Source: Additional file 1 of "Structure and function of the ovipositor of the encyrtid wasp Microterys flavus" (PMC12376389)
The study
The authors combine X-ray microtomography, electron microscopy and live filming to work out how the ovipositor (egg-laying apparatus) of this tiny wasp is built and used. The wasp is a parasitoid of soft scale insects.

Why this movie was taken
To document the behaviour of living females on their host, with attention to the terebra, the thin shaft of the ovipositor. At rest it is sheathed by the paired 3rd valvulae at the rear of the metasoma (the hind body region). One female was placed with one brown soft scale, Coccus hesperidum (the low, domed insect under the wasp), in a closed Plexiglas chamber of 5 x 4 x 3 mm and filmed through a stereomicroscope under LED light, with manual focus. Colours are natural; there are no markers or treatments. The file is edited into two parts; whether both show the same female, and whether playback is in real time, is not stated. The frames seen carry no clock or scale bar.

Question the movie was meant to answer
What does the female do with her antennae, body, terebra and mouthparts while on the host?

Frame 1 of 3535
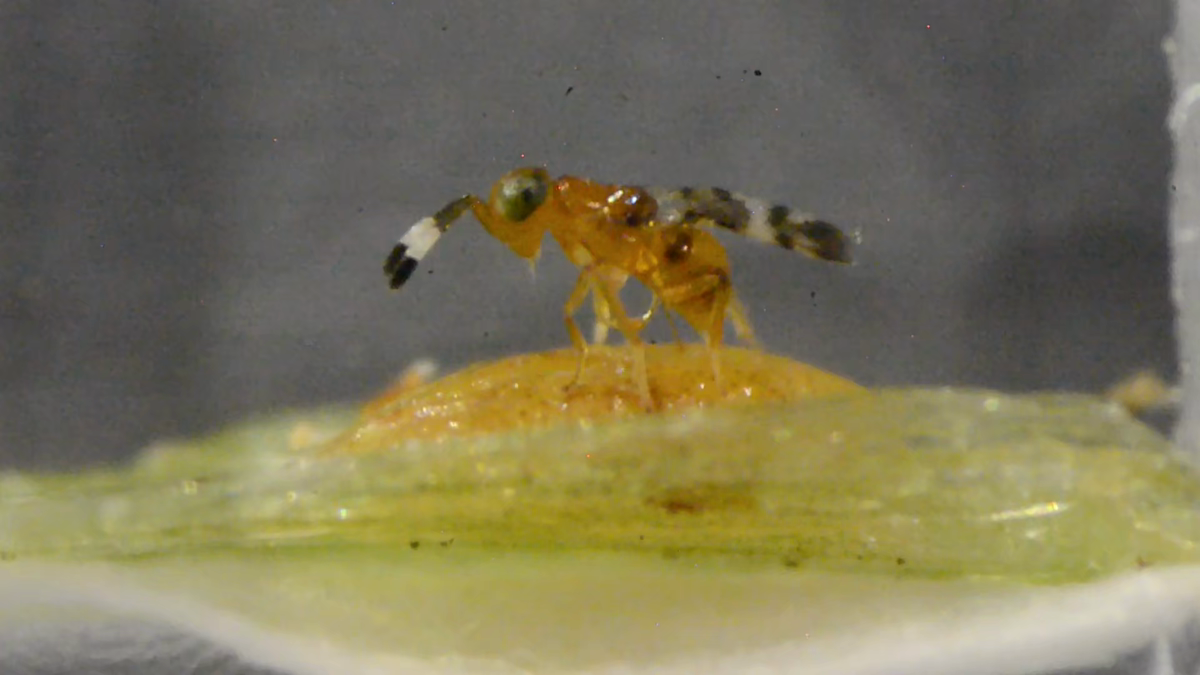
The system is a parasitoid and its living host: a female *Microterys flavus* must assess a soft scale, pierce its cuticle and place an egg in a body that will feed her larva. In parasitoid wasps generally, the antennae carry touch and chemical receptors that judge host identity and quality. The terebra is built from interlocking valvulae, one dorsal and two ventral, that slide along one another. Muscles in the metasoma swing it out of its sheath and drive it, and the egg squeezes down its narrow canal. Many encyrtids also drink host haemolymph from such punctures, gaining protein for maturing eggs. The movie can therefore test how antennae, posture, terebra and mouthparts are used in sequence.

The female is already on the scale's back, standing high on extended legs with her metasoma angled down toward the host. Her antennae reach forward and down but end clear of the cuticle, and her mouthparts are well above it, so she is neither drumming nor feeding at this instant. A faint, thin, straight line runs from beneath the front of her metasoma down to the cuticle, behind the middle leg; it is probably the terebra, already swung out of its sheath, which would make this a drilling stance. Its tip cannot be resolved, so I cannot say that it is inserted. The fine pale curve beside it is more likely part of a leg.

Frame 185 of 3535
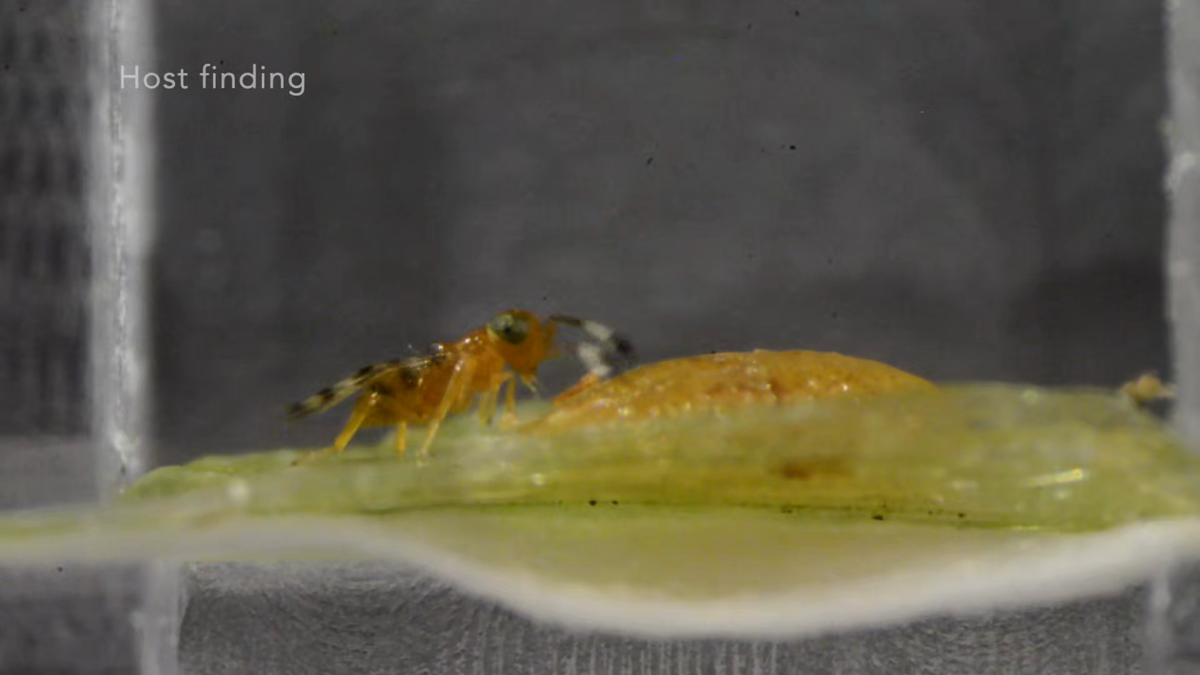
The female is now at the host-finding stage, as the caption says. She has all her weight on the leaf and faces the scale, with her head at its margin and her elbowed antennae stretched forward so that the clubs hang at or just above its edge. Receptors there could sample cuticular wax, contour and any honeydew. In earlier work, honeydew from brown soft scale stimulated searching by this species, but this frame cannot show which cue guides her. The antennal tips are blurred, perhaps from rapid movement, so actual tapping is not yet established.

Her metasoma lies low behind her and no terebra is exposed, as expected if she withholds drilling until she has assessed the host. The scale itself shows no obvious reaction.

The opening view now appears to be a title image, with the wasp's pose unchanged beneath the credits, so it should not be read as the start of the sequence or as a behavioural pause.

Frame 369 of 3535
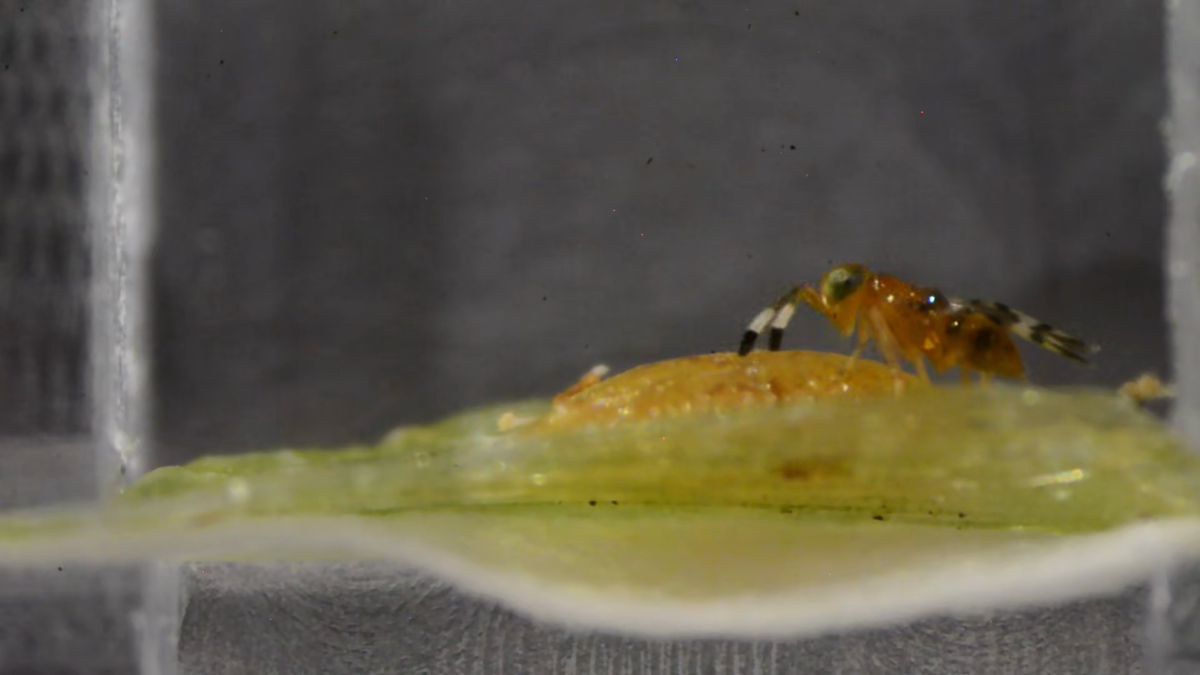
The female has moved from finding the host to examining it. She climbs over the margin, walks the length of the scale's back and descends at the far end. She then turns round and steps partly back up, with her antennal clubs again on the dome. The clubs are held down at or very near the cuticle for most of the crossing, supporting the contact that was uncertain earlier, though the rhythm of any drumming is not resolved.

Walking end to end while touching the surface could give her both chemical cues and a measure of host size. In other work, *M. flavus* lays more eggs in larger scales, so size matters to her; whether she is measuring it here is a guess, and she may also be seeking a drilling site or a stance.

No terebra is visible, even with her metasoma raised mid-crossing, so drilling is not evident. The scale shows no clear response, as expected of a largely sedentary insect.

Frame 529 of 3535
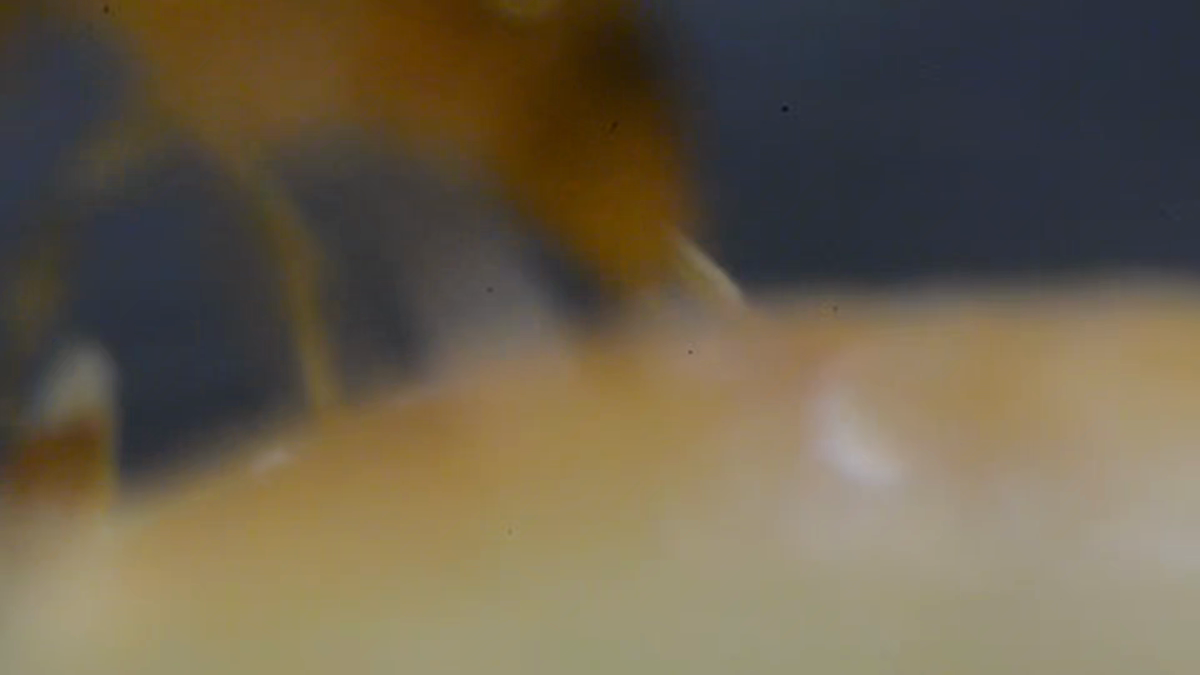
The female has moved from examining the scale to setting up to drill. A fade hides the moment she mounts; afterwards she stands on its back, still reaching down with one antenna, then lifts both clubs clear, straightens her legs and brings the tip of her metasoma down to the cuticle. She holds this stance while an antenna later drops again, so the antennae may keep monitoring the host after a site is chosen. The caption supports this reading, and so the raised pose in the title image probably was a drilling posture.

While she holds it, a short pale projection bridges the metasoma tip and the cuticle; it may be the sheathed end of the ovipositor, though a far leg could look the same. In another chalcidoid, the metasoma bends down so that its tip taps the surface, and the 3rd valvulae steady the terebra against buckling until it has a hold (PMC10408236). Raising the body probably gives the terebra room to swing down, while the braced legs resist the push.

A second fade leads to a close-up that begins out of focus. The pale shaft slanting from the rear of the metasoma to the scale is probably a hind-leg segment, because it lies too far back for the hinge of the terebra. Sliding of the valvulae and penetration are not resolved.

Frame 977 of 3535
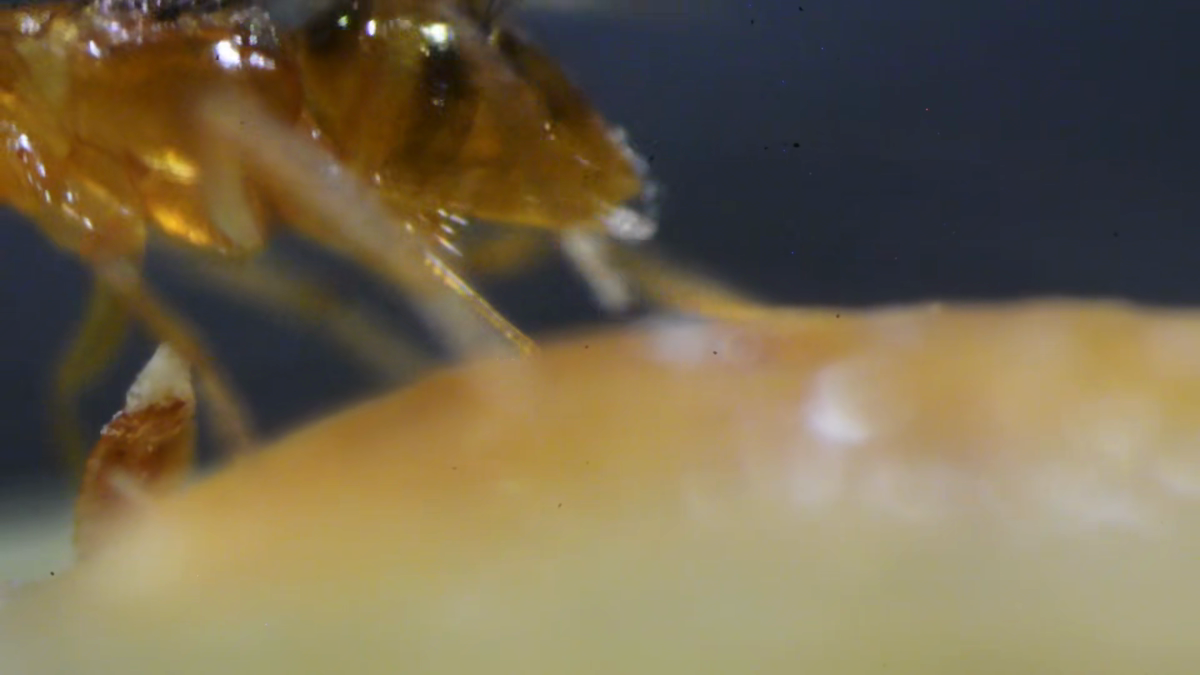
The female now appears to be drilling, and the caption announces penetration of the host's skin. A thin, straight, unjointed shaft runs from beside a cluster of bristles beneath the metasoma, well forward of its tip, to the cuticle. It stays in that position while a hind leg moves, so it is probably the terebra, although the nearby middle leg partly overlaps it. The jointed pale shafts at the rear are the hind legs.

This placement fits known chalcidoid mechanics: once the tip of the terebra has a hold, the metasoma and the 3rd-valvula sheath are lifted out of the way (PMC10408236). The pale tuft at the rear may be the sheath tips. Her braced legs probably counter the thrust, but the exposed shaft does not clearly shorten, so the penetration named in the caption is not itself seen, nor is egg passage.

Meanwhile a hind leg repeatedly passes along and above the metasoma tip, at times lifted clear of the host, probably grooming it. The host shows no visible reaction.

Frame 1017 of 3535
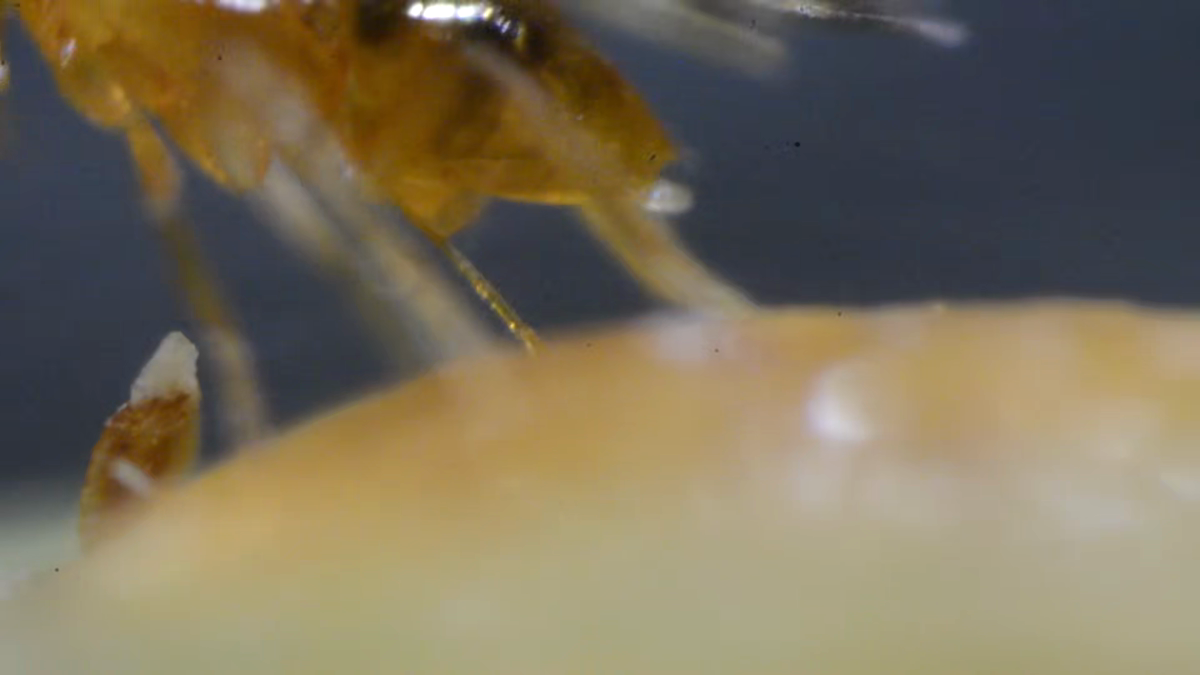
The female now has her terebra planted in or on the host while her body shifts around it. The thin shaft stands clear of the middle leg, confirming the earlier identification. It runs from a peaked bulge under the metasoma to the same spot on the cuticle. Her body has risen and moved slightly rearward, so the fixed contact suggests that the tip is anchored, though it could be lodged only in the cuticle.

The bulge was not evident before. Probably the ovipositor base has rotated, drawing the soft underside and its last sternite down around the shaft. The pale tuft, probably the sheath tips, stays at the metasoma's rear, consistent with the terebra leaving its sheath.

The hind leg that was passing the metasoma tip is lowered to the scale early on, probably restoring support. Exposed shaft length changes little, so there is no clear sign of deepening. The shaft's beaded look could be surface structure or glints and does not show egg passage.

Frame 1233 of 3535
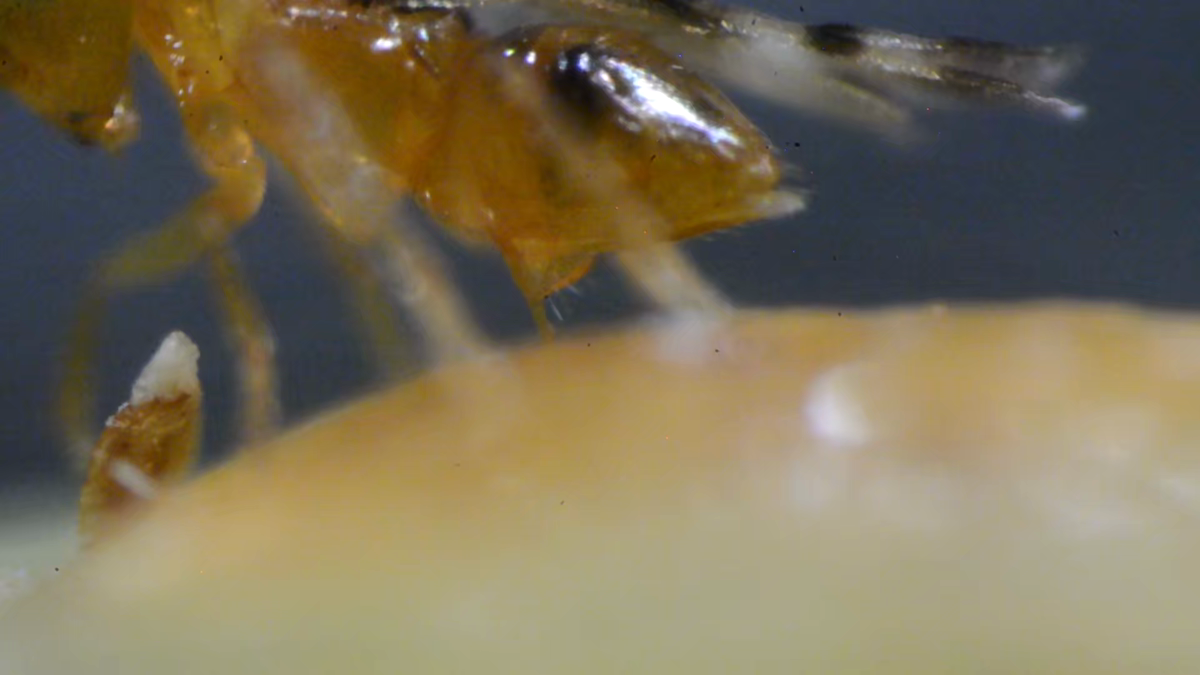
The female has now driven her terebra much deeper into the scale. Its exposed length first stays nearly constant or increases slightly while she raises her body and shifts a hind leg back and then forward. It then begins to shorten, and a rapid drop of the metasoma leaves only a short stub above the same entry point. A straight shaft that shortens without bowing as its base descends, on a fixed contact, has most likely entered the host, so a tip lodged only in cuticle is now unlikely. Some of the shaft is also hidden by the bristled ventral cone, probably the last sternite, which now nearly touches the cuticle and may brace or guide it.

The slow start and quick descent suggest that resistance fell, probably once the cuticle was breached, with leg flexion and sliding valvulae together advancing the shaft. The shaft also stands more upright. The pale tuft remains at the rear, as expected of sheath tips left behind.

Her mouthparts are clear of the host, so she is not feeding; egg passage remains unseen.

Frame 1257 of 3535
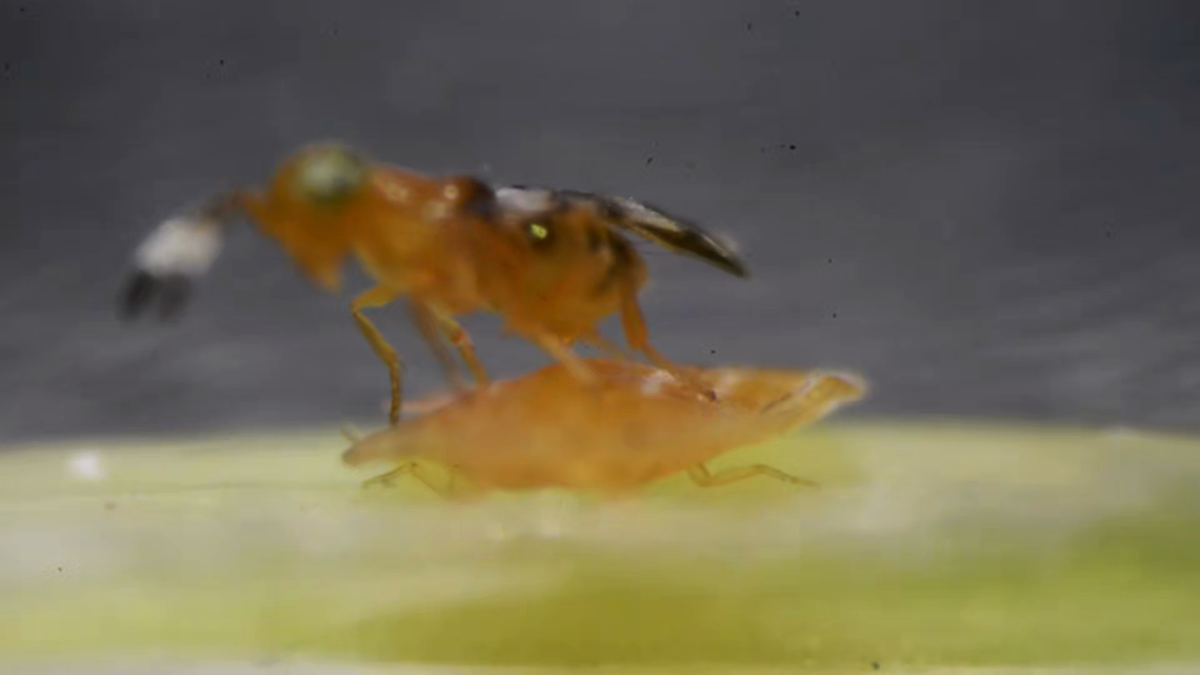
The deep insertion is held only briefly before the film cuts away. The female's terebra stays at the same entry point while her metasoma rises slightly and a little more of the shaft shows, so she may be easing it back, although the change is too small to call withdrawal. Egg passage is still not shown.

After the cut, she, or another female, stands on a scale with her body raised, her antennae held forward clear of the host and her metasoma lowered toward its back. This resembles the drilling stance, but no terebra can be made out.

The host is now more informative. Its thin legs are spread on the leaf and its rear margin is lifted, showing that this scale is not sealed flat. It could be bracing or lifting against the attack, but the film does not show the posture developing, so it may have begun earlier. This scale looks flatter than the domed one, and may be another individual or a younger stage, so the two cannot be read as before and after.

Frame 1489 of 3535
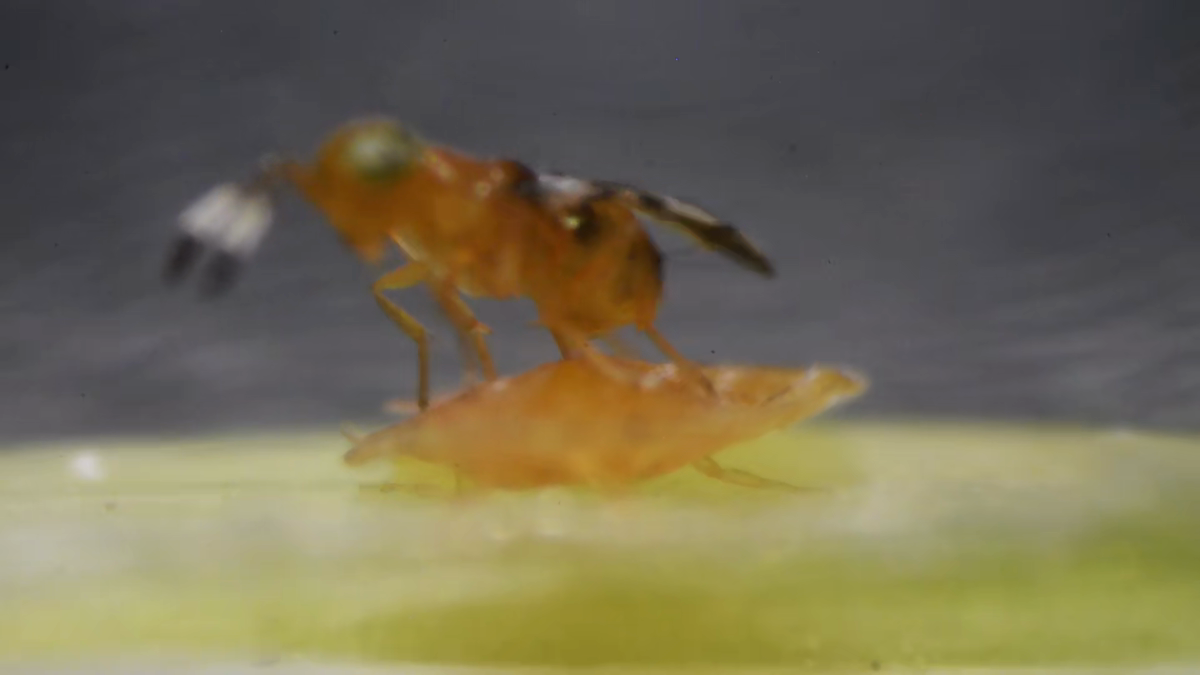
The female is probably working an inserted terebra inside the host, using repeated lifting and lowering of her body. From a low stance she rises high on her legs, sinks again, then rises partway, while staying over the same region of the scale. Her feet make only small adjustments, and a hind leg may be lifted briefly at full height. A peaked bulge beneath the metasoma resembles the swung-down ovipositor base seen earlier, but the shaft itself is not resolved, so its depth cannot be followed.

The caption calls this host assessment and envenomation. In parasitoid wasps generally, sensilla on the terebra sample the host's interior, and venom passes down the egg canal to alter host movement, immunity or physiology. Changing depth could let her taste or inject at several places, but neither is visible. Her antennae stay clear of the host, so any assessment now is probably internal.

The scale is not inert. Its margin stays lifted, but a leg showing beneath that end straightens, bends and straightens again during the bout. Her weight rocking the body could bend it passively, yet the same bend occurs when she is low and when she is high, so active movement is more likely and complete paralysis is not yet evident.

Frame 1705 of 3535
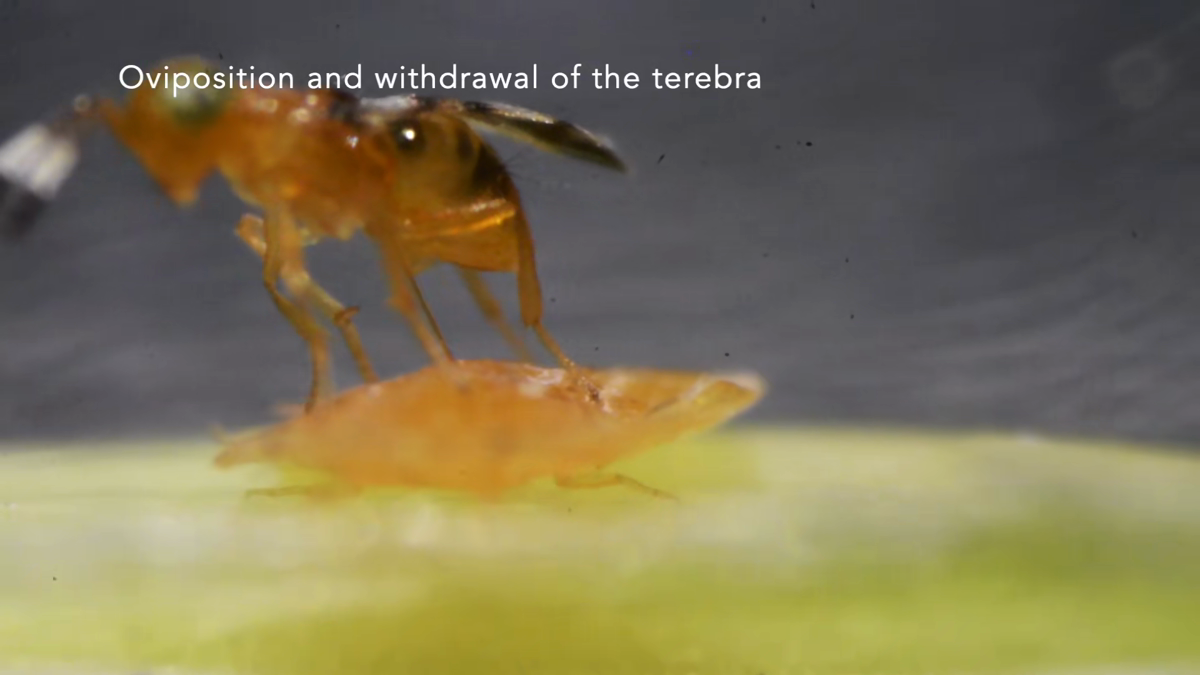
The female first holds still and low over the scale; after a fade she stands higher, with part of her terebra exposed, as the caption announces oviposition and withdrawal. In the first clip her metasoma stays close above one region of the scale, without the earlier lifting and sinking, and her body only creeps upward. The fade hides how she reached the higher stance on straighter legs, so the drawing out of the shaft is not seen.

A thin, dark, unjointed shaft now runs from beneath the front of the metasoma to the host, beside the middle leg; this supports the earlier guess that the terebra was inserted. Its tip has not visibly left the scale.

The still clip comes before the oviposition caption, so it may belong to envenomation or assessment rather than egg passage. The captioned phase is the high stance, with only part of the shaft inside. In encyrtids generally, a deformable egg squeezes down the canal, and its stalk is often left through the host's cuticle as an air supply for the larva; a shallow terebra would suit placing such an egg, but that is a guess and neither egg nor stalk is visible here. The scale's margin stays lifted, and its visible leg holds one bent posture through most of the still clip, which could reflect venom or simply rest.

